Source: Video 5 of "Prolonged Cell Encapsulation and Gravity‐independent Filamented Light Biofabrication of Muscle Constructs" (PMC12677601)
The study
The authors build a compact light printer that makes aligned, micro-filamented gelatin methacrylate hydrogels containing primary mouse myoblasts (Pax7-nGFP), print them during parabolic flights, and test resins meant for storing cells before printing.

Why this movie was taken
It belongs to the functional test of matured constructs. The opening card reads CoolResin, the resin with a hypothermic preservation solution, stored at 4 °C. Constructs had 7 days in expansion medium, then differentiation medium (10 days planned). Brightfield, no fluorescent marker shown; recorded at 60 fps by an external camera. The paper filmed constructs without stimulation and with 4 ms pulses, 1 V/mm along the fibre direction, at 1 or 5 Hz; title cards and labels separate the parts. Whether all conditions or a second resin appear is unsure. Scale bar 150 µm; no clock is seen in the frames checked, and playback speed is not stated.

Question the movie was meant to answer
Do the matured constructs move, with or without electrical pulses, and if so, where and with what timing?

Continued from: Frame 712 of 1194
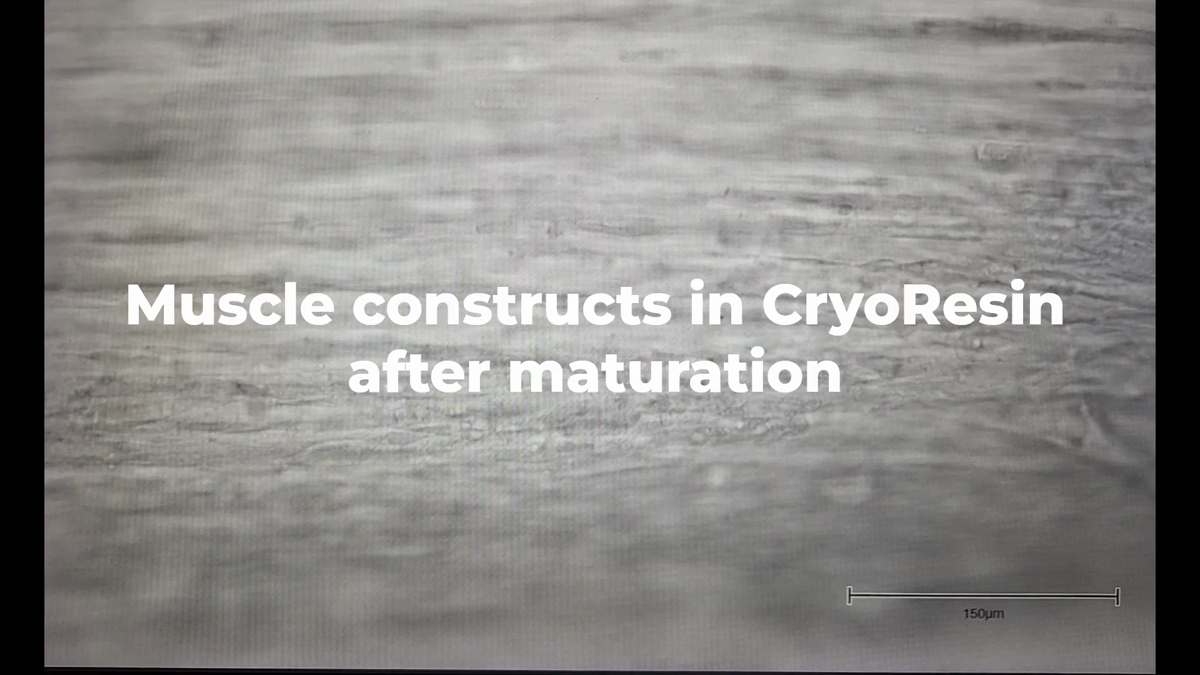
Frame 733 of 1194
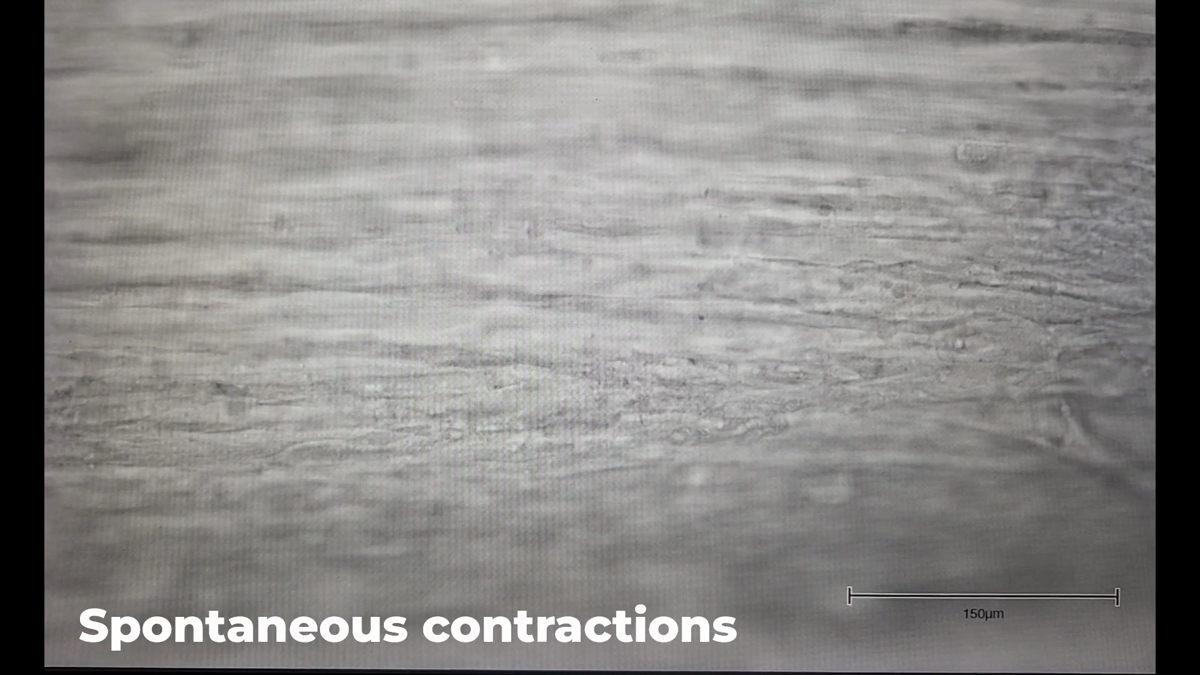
The CryoResin construct is carried along its fibre axis and then stops, but this is probably not myotubes shortening. Granular strands, small rounded bodies and the branched structure's surroundings all travel 10–11 µm the same way within about 8 frames, roughly a quarter of a second if 30 frames are one second.

Shortening tissue should move by different amounts along its length, little where it is held and more farther away, as the CoolResin construct did. Here the two ends of the view, some 450 µm apart, travel the same distance to within about a micrometre. Movement of the stage or dish, or of the whole gel drifting after handling, explains that more simply. Relaxation of muscle lying outside the view and dragging this region as one block is possible but less likely. The fixed scale bar rules out only motion of the external camera.

After the slide the tissue stays within a few tenths of a micrometre until the "Spontaneous contractions" label appears, so this interval contains no twitch that can be credited to the CryoResin myotubes.

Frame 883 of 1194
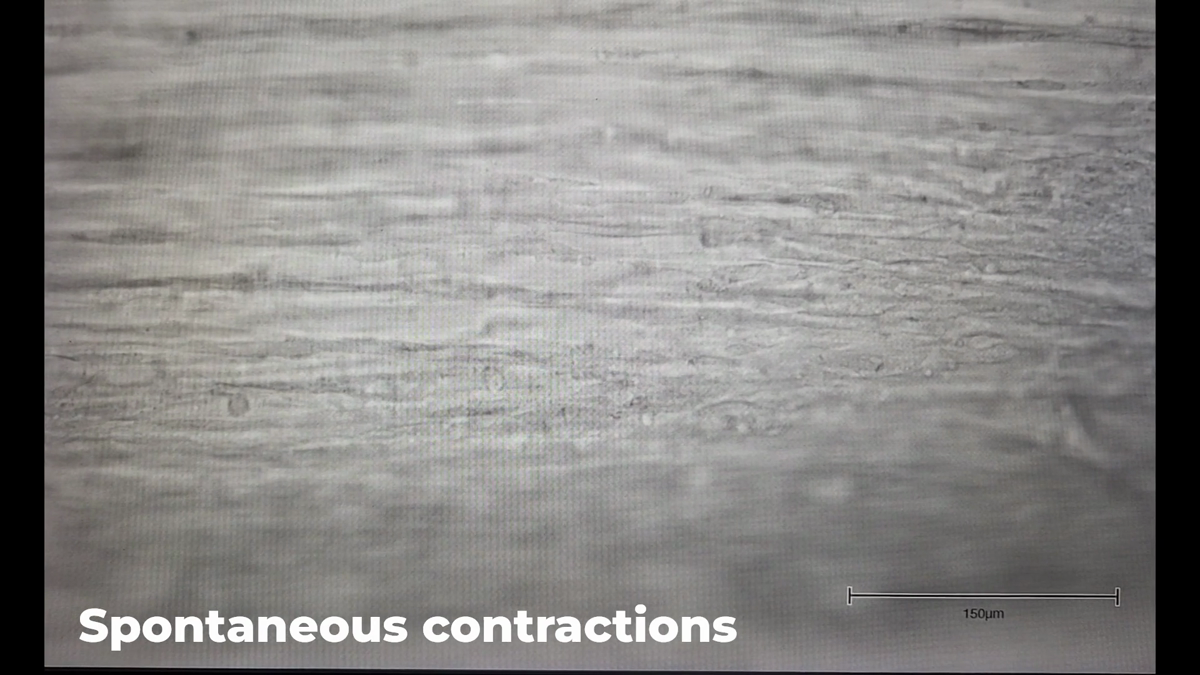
The CryoResin myotubes twitch spontaneously, though far more weakly than the CoolResin ones. Near frames 741, 773, 801, 831 and 861, regions about 440 µm apart along the fibre axis move closer together by 1–2.5 µm and separate again within about 6–12 frames. In the first and strongest twitch the two ends move in opposite directions, toward each other, by up to about 2 µm each. Stage or camera movement would not do that, so the tissue between them is shortening, by about half a percent. The spacing of 28–32 frames is close to one second if 30 frames are one second.

Small displacements of the whole view, under or about 1 µm, lie on top of these and are strongest around frames 845–855. They look like handling or vibration and would mask the twitches to the eye.

Between about frames 787 and 813 the focal plane changes in two gradual steps. A rounded cell and fine wavy strands become sharp and stay so, which fits refocusing better than a twitch. The new plane shows elongated, aligned, cell-like strands and rounded, probably unfused cells.

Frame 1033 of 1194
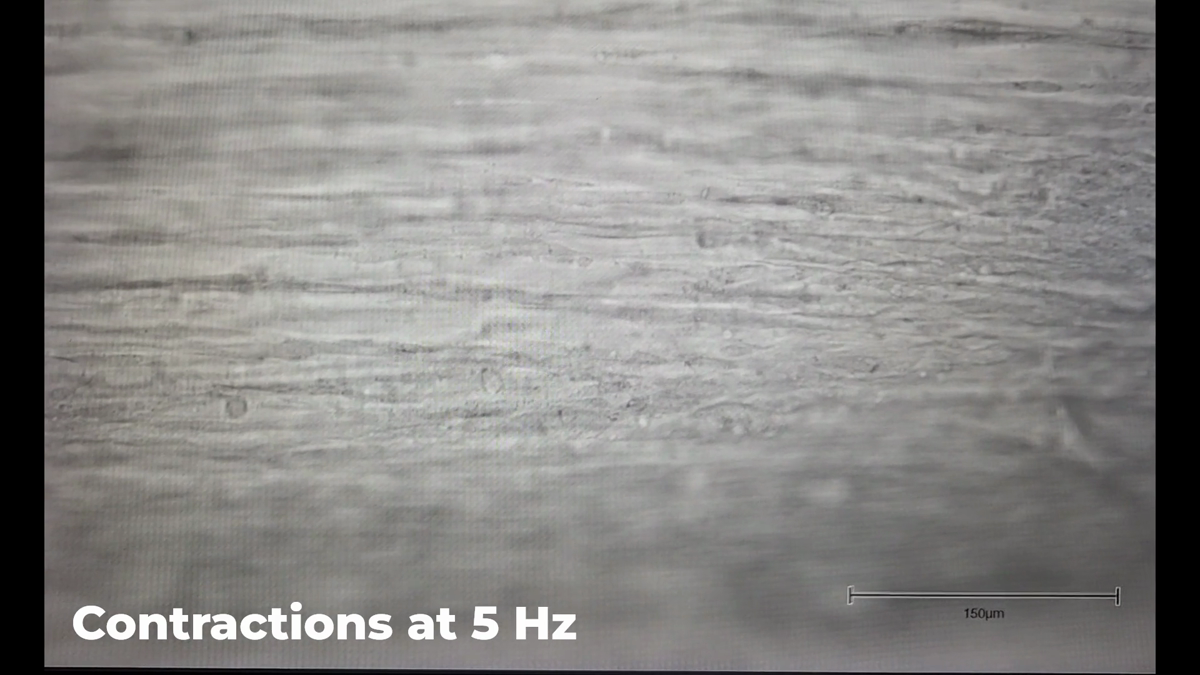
The CryoResin myotubes follow the 5 Hz pulses. From frame 897, shortly after the label changes, the tissue moves along the fibre axis every 6 frames, about 200 ms if 30 frames are one second. The isolated rounded cell moves back and forth by about 1 µm, and the oval cell among the upper strands by about 2 µm. The movement grows from about 0.4 µm at one end of the view to 2.5 µm toward the other, near the branched structure's end. Such a gradient is expected of shortening tissue, not of a shaking stage.

The strands also stay 1–2 µm displaced at the most relaxed point of each cycle, so they do not relax fully between pulses, as in an unfused tetanus. Oval outlines and the branched structure change focus in the same rhythm, which tilting or thickening tissue would cause.

Near frame 941 one beat is missing, and the next comes exactly in step with the earlier ones. That points to an outside timekeeper: either one pulse failed, or the myotubes failed to answer it. The abrupt start follows a repeated still frame, so a cut there is possible, but the rhythm itself is continuous.

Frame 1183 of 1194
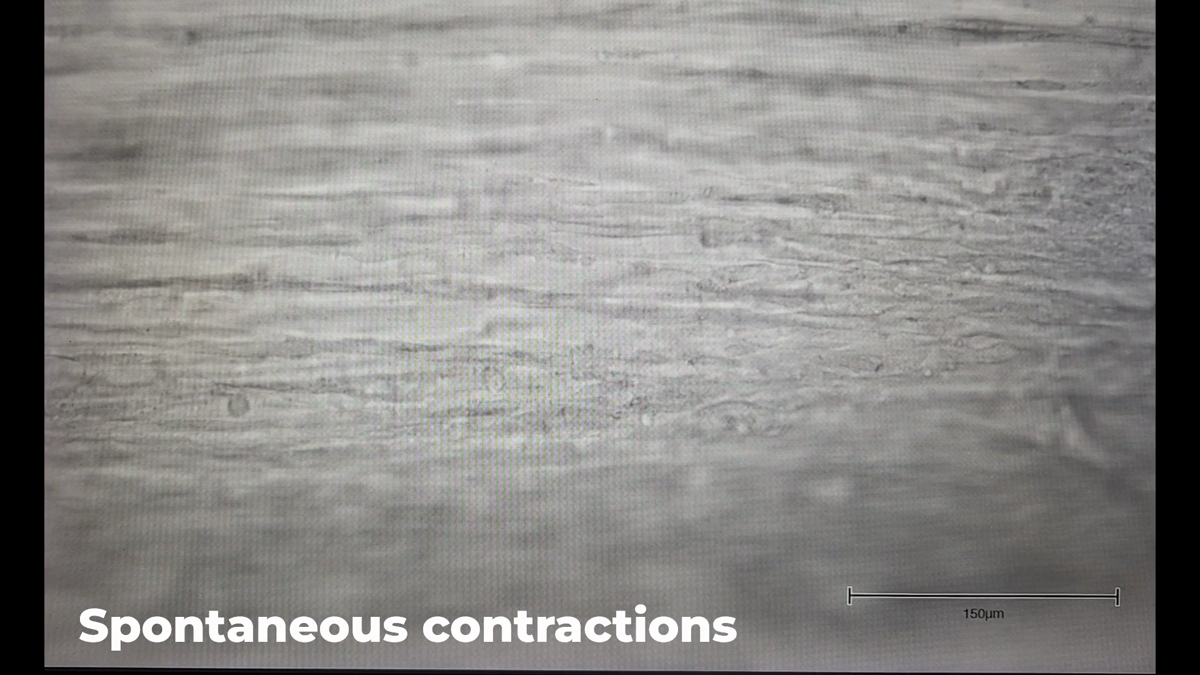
The CryoResin myotubes keep step with the pulses until about frame 1099, then stop and relax. No decline in the beat is evident over the last two seconds or so of pacing, so excitation, calcium release and calcium recovery keep up at 5 Hz for this period.

When the beat stops, the oval cell slips about 1 µm back along the fibre axis within 8 frames and then creeps another few tenths of a micrometre, and oval outlines and the branched structure sharpen again. This happens smoothly and just before the label returns to "Spontaneous contractions" at frame 1107, so it is the release of tension held between pulses, not a cut.

The muscle does not then fall silent. Near frames 1123, 1147 and 1175, regions about 440 µm apart approach by 0.6–1 µm and part again within about 8–10 frames. These weak spontaneous twitches, 24–28 frames apart, about 0.9 s if 30 frames are one second, are strongest toward the end where the paced movement was also largest. Probably fewer myotubes fire together than when an electric pulse recruits them all at once.

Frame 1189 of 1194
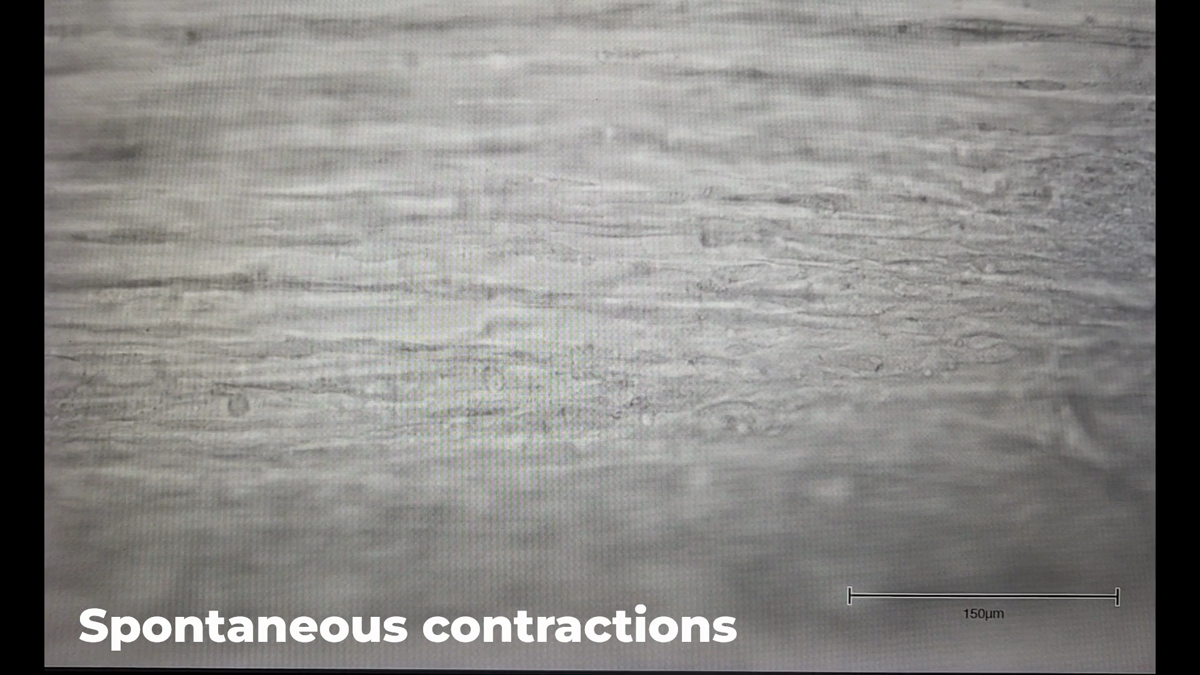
The CryoResin myotubes are mechanically quiet here. Under the "Spontaneous contractions" label, the oval cell among the upper strands, the two rounded cells lower down and the arms of the branched structure all keep their positions and focus to about a tenth of a micrometre.

If 30 frames are one second, these frames cover about 200 ms, longer than the shortening phase of the earlier twitches, so a twitch of that size would have shown. The last weak twitch peaked around frame 1175, and earlier ones were 24–28 frames apart, so this is the expected pause between spontaneous contractions, with cytosolic calcium probably low and few cross-bridges pulling.

The position reached after pacing persists. It is therefore the relaxed state, regained once the tension held during 5 Hz pulses had gone. The quiet says nothing against contractility, since the same strands followed the pulses and twitched unaided shortly before.

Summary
Myoblasts in a gelatin gel with aligned filaments are expected to elongate, fuse and build sarcomeres; an electric pulse, or spontaneous firing, can then make the myotubes shorten along the fibre axis. Paced tissue here beats every 6 frames under the 5 Hz label, and the companion movie labelled 1 Hz twitches every 30, so 30 frames are taken as one second.

The CoolResin construct (frames 119–595) twitches locally without pacing: paired rounded bodies are pulled mostly about 8 µm, up to 12 µm, every 22–28 frames, with smaller opposing pulls between. From 263 to about 391 much of the tissue shortens and beats every 6 frames on top of that shortening. It relaxes by about 425 and the spontaneous pulls resume.

The CryoResin construct (713–1194) slides 10–11 µm uniformly at first, probably stage or dish movement, and is refocused between 787 and 813. It shows weak spontaneous shortenings (741–861 and 1123–1175, 24–32 frames apart). From 897 to 1099 it beats every 6 frames by up to about 2.5 µm, then relaxes.

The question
Yes. Constructs from both resins move with and without pulses. Unpaced twitches come at roughly 1–1.3 per second and are local; they are about 8 µm in CoolResin and 1–2.5 µm in CryoResin. Under the 5 Hz label both move at the pulse rate, over much of the view. In CryoResin one beat is missing near 941 and the next comes in step, which supports external pacing. Movement is graded along the fibre axis, unlike a stage shift. The beat and label boundaries do not coincide exactly (the CoolResin beat stops about 24 frames before its label). There is no 1 Hz part in this movie; the companion movie shows it for both resins. One field per resin cannot rank them, and without a myosin block a direct effect of the field on the gel is only unlikely, not excluded.

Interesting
1. Neither construct relaxes fully between 5 Hz pulses: the bundle in CoolResin stays several micrometres shortened, the CryoResin strands 1–2 µm, and both recover afterwards. This resembles an unfused tetanus. Sure of the shift and recovery, moderately sure of the cause. Test: measure force and calcium from 1 to 10 Hz, then block myosin.

2. In CoolResin the bundle follows each pulse, while the paired bodies swing 10–15 µm mainly on every fourth, with smaller swings midway. Some myotubes may be refractory or release less calcium at 200 ms spacing; their own rhythm, about 24 frames, may also have become locked to the pulses. Sure of the pattern, unsure of the cause. Test: image calcium in single myotubes while changing the pulse rate.

3. Rounded cells persist among the aligned strands in both resins. They could be unfused reserve cells, which can retain Pax7 in human myoblast cultures (PMC10486062), or dying cells. Sure they are present, unsure of identity. Test: image Pax7-nGFP with a viability dye and a myosin heavy chain stain.

